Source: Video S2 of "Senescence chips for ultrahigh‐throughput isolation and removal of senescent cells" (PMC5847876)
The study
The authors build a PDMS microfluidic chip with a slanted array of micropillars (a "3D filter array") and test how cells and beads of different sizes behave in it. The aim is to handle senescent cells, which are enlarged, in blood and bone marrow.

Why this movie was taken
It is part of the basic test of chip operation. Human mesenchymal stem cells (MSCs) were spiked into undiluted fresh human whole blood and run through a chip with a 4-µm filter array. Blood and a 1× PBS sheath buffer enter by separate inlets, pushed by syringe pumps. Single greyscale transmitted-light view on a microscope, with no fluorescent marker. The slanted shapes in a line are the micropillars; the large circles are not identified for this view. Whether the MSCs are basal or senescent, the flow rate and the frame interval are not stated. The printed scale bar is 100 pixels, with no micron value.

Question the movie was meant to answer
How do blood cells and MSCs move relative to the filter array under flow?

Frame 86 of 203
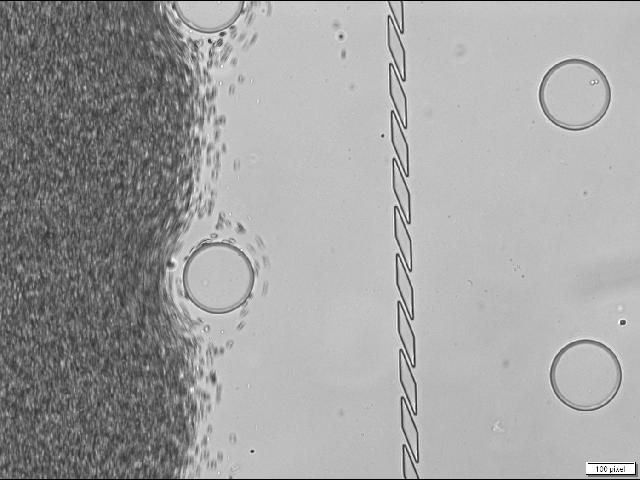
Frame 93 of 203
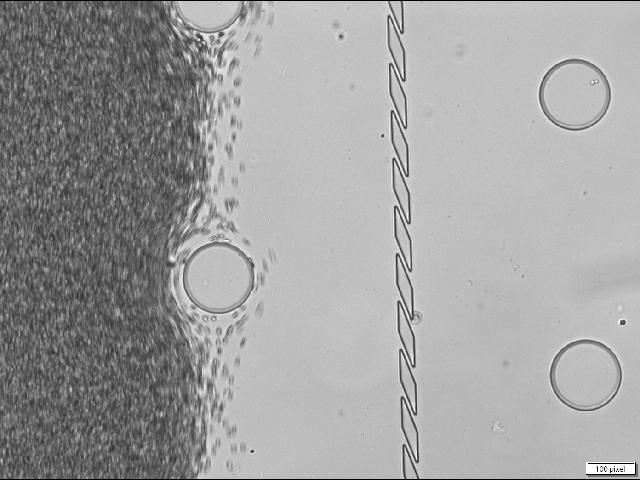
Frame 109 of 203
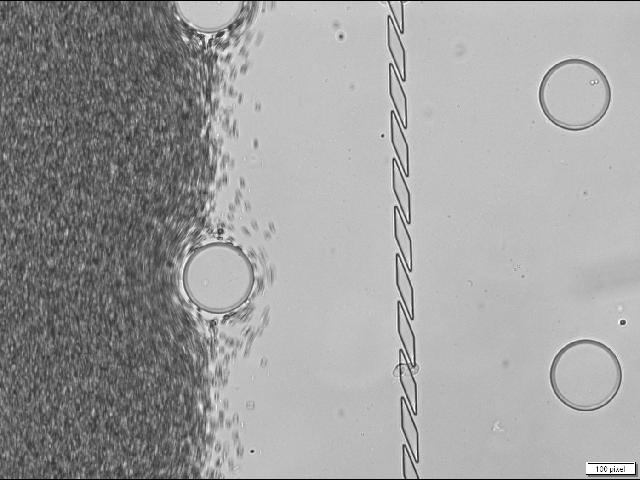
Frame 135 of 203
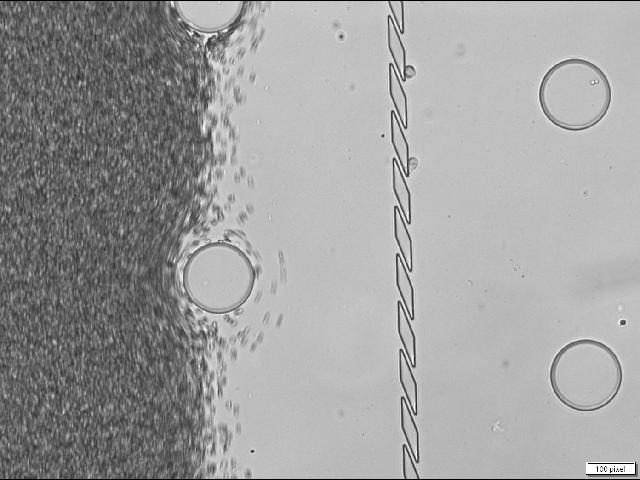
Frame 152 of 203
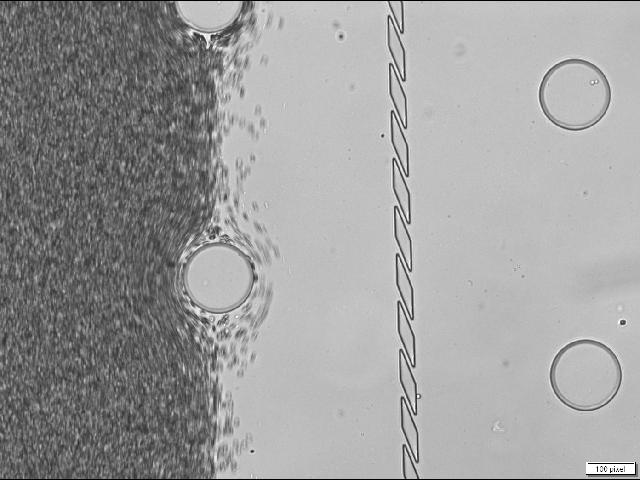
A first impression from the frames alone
A straddling body advances in register with the pillar pitch while keeping a lobe on each side. Seen: lobes on both sides of the row at frame 104 and still near frames 109-110, about one pillar spacing farther on per frame with one double step, while free cells cover 4-9 spacings per frame. Inference: a cell threaded through a closed gap could not move sideways past solid pillars, so the body must bridge above or below them or be two tethered cells. Stick-slip at each gap would explain the register. A steady speed near one pitch per frame, sampled stroboscopically, would look the same, although the double step argues mildly against that. If real, this is a leakage or ratcheting mode that simple size exclusion does not predict.

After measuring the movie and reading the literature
Two cell bodies slide along beneath the filter
In one movie of a blood-filtering chip, two wide bodies (cells or cell pairs) travelled along the filter row with one end on each side and part of each overlapping the pillars, and whether they slide smoothly or hop from gap to gap cannot be settled at this frame rate.

What cannot be tested comes first. The movie has about one frame per pillar spacing, a single top view and no dye. It cannot show motion between frames, prove that a body lies under a pillar, or count nuclei.

The chip holds large cells on one side of a slanted row of pillars. The first reader saw a body with a lobe on each side of the row. It is real: 9 of 9 frames, 103 to 111, 29-32 pixels wide, held together over 440 pixels. A second body does the same in 4 of 4 tracked frames, 110 to 113. That makes two bodies in one movie.

Both overlap the pillars. Signal inside the pillar outlines is above the quiet-frame limit in 12 of 12 measurable frames. It is above that limit in 2 of 15 controls on the right side, one marginal and one a pair mislabelled as a single, but also in 3 of 4 frames of known right-side pairs, so overlap alone is not proof. The supplement says that the pillars are not bonded to the glass and leave an opening. Passage beneath them is therefore a strong inference. Touching pairs occur at the filter, but the paper's enlarged senescent cells measure about 27-28 micrometres, so one large cell is nearly as likely as a pair.

Is the motion stepwise? Seven of eight moves of the first body are close to one spacing and one is double. Its position within the repeat still drifts by almost a quarter spacing, and steady speed fits better than locking, 1.4 against 3.5 pixels. The second body moves 2.0, 2.1 and 2.3 spacings and slides through the repeat. Several measurements go the other way: the double step itself, a right lobe that keeps its place from 106 to 109, and the 4% coincidence needed for an arbitrary speed to match the spacing so closely. Single bodies also crowd below pillar tips (n=52, p=0.002) and pause there in three places. A dropped frame could not be tested. I lean to steady sliding at 0.6, no more.

All six figures and the supplement were opened. They give the clearance and show some large beads and stem cells escaping, but no straddling body. The nearest paper opened, a slanted weir, shows tumour cells partly squeezed into a vertical gap yet guided along it. What is left as new is small: two bodies straddling a row of hanging pillars, with their exit out of view.

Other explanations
1. Stick-slip or ratcheting, one hop per gap, probability 0.35-0.4. For: steps near 1 and 2 pitches, right-lobe phase flat in 106-109, the 4% coincidence needed otherwise, notch crowding (n=52) and 3 pauses of single bodies. Against: body 1 drifts 0.23 pitch and the locked model is worse by delta AIC 13-14; body 2 slides through phases at 2.0-2.3 pitch/frame.
2. One large deformed cell instead of a pair, probability 0.45. See above; a nuclear dye is needed.
3. Two unconnected cells opposite each other, probability 0.04. Against: width constant at 29-32 px and joint rotation over 9 frames.
4. A body threaded only through a diagonal gap, probability 0.02. Against: it would be stopped by the next pillar; signal inside pillar outlines in 12 of 12 frames.
5. Outline shake artefact, probability <0.01. Bodies are plain in raw frames; shaken frames (e.g. 15, 27, 66, 146) are excluded.

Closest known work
PMC6406949 (opened by keyword), nearest: slanted weir on which flexible tumour cells were seen partially squeezed into the vertical gap while still guided to the outlet. Same: a cell held part-way in a clearance and carried along a slanted barrier. Different: continuous weir, gap on top, no pillar lattice, no body with lobes on both sides in the passages read. Left as new: 2 bodies straddling a discontinuous row of hanging pillars.
PMC5446400 (opened by keyword): asymmetric pillars rotate and deflect clusters; 63 um gaps, nothing under pillars.
PMC5529452 (listed only): ratchet through tapered constrictions, a different mechanism.
PMC5847876 (source): gives the clearance, not the straddling transport.

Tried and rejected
Strict locking: worse model for body 1, absent in body 2, but not excluded. Phase clustering of the singles nearest the row (R=0.86) not used, since closeness forces them into the notch; the others show little (R=0.13, n=27). Automatic straddle search also returned pillar outlines in shaken frames, a granular clump (38-40), smaller bodies under pillars (115-120) and bodies just touching the row; only the two wide bodies were kept, by eye. Pillar-overlap signal is also raised in smaller bodies (5 of 5 frames, 115-120) and in right-side pairs (3 of 4 frames), so it does not by itself prove straddling. Dropped-frame test uninformative. Beads are a poor control.

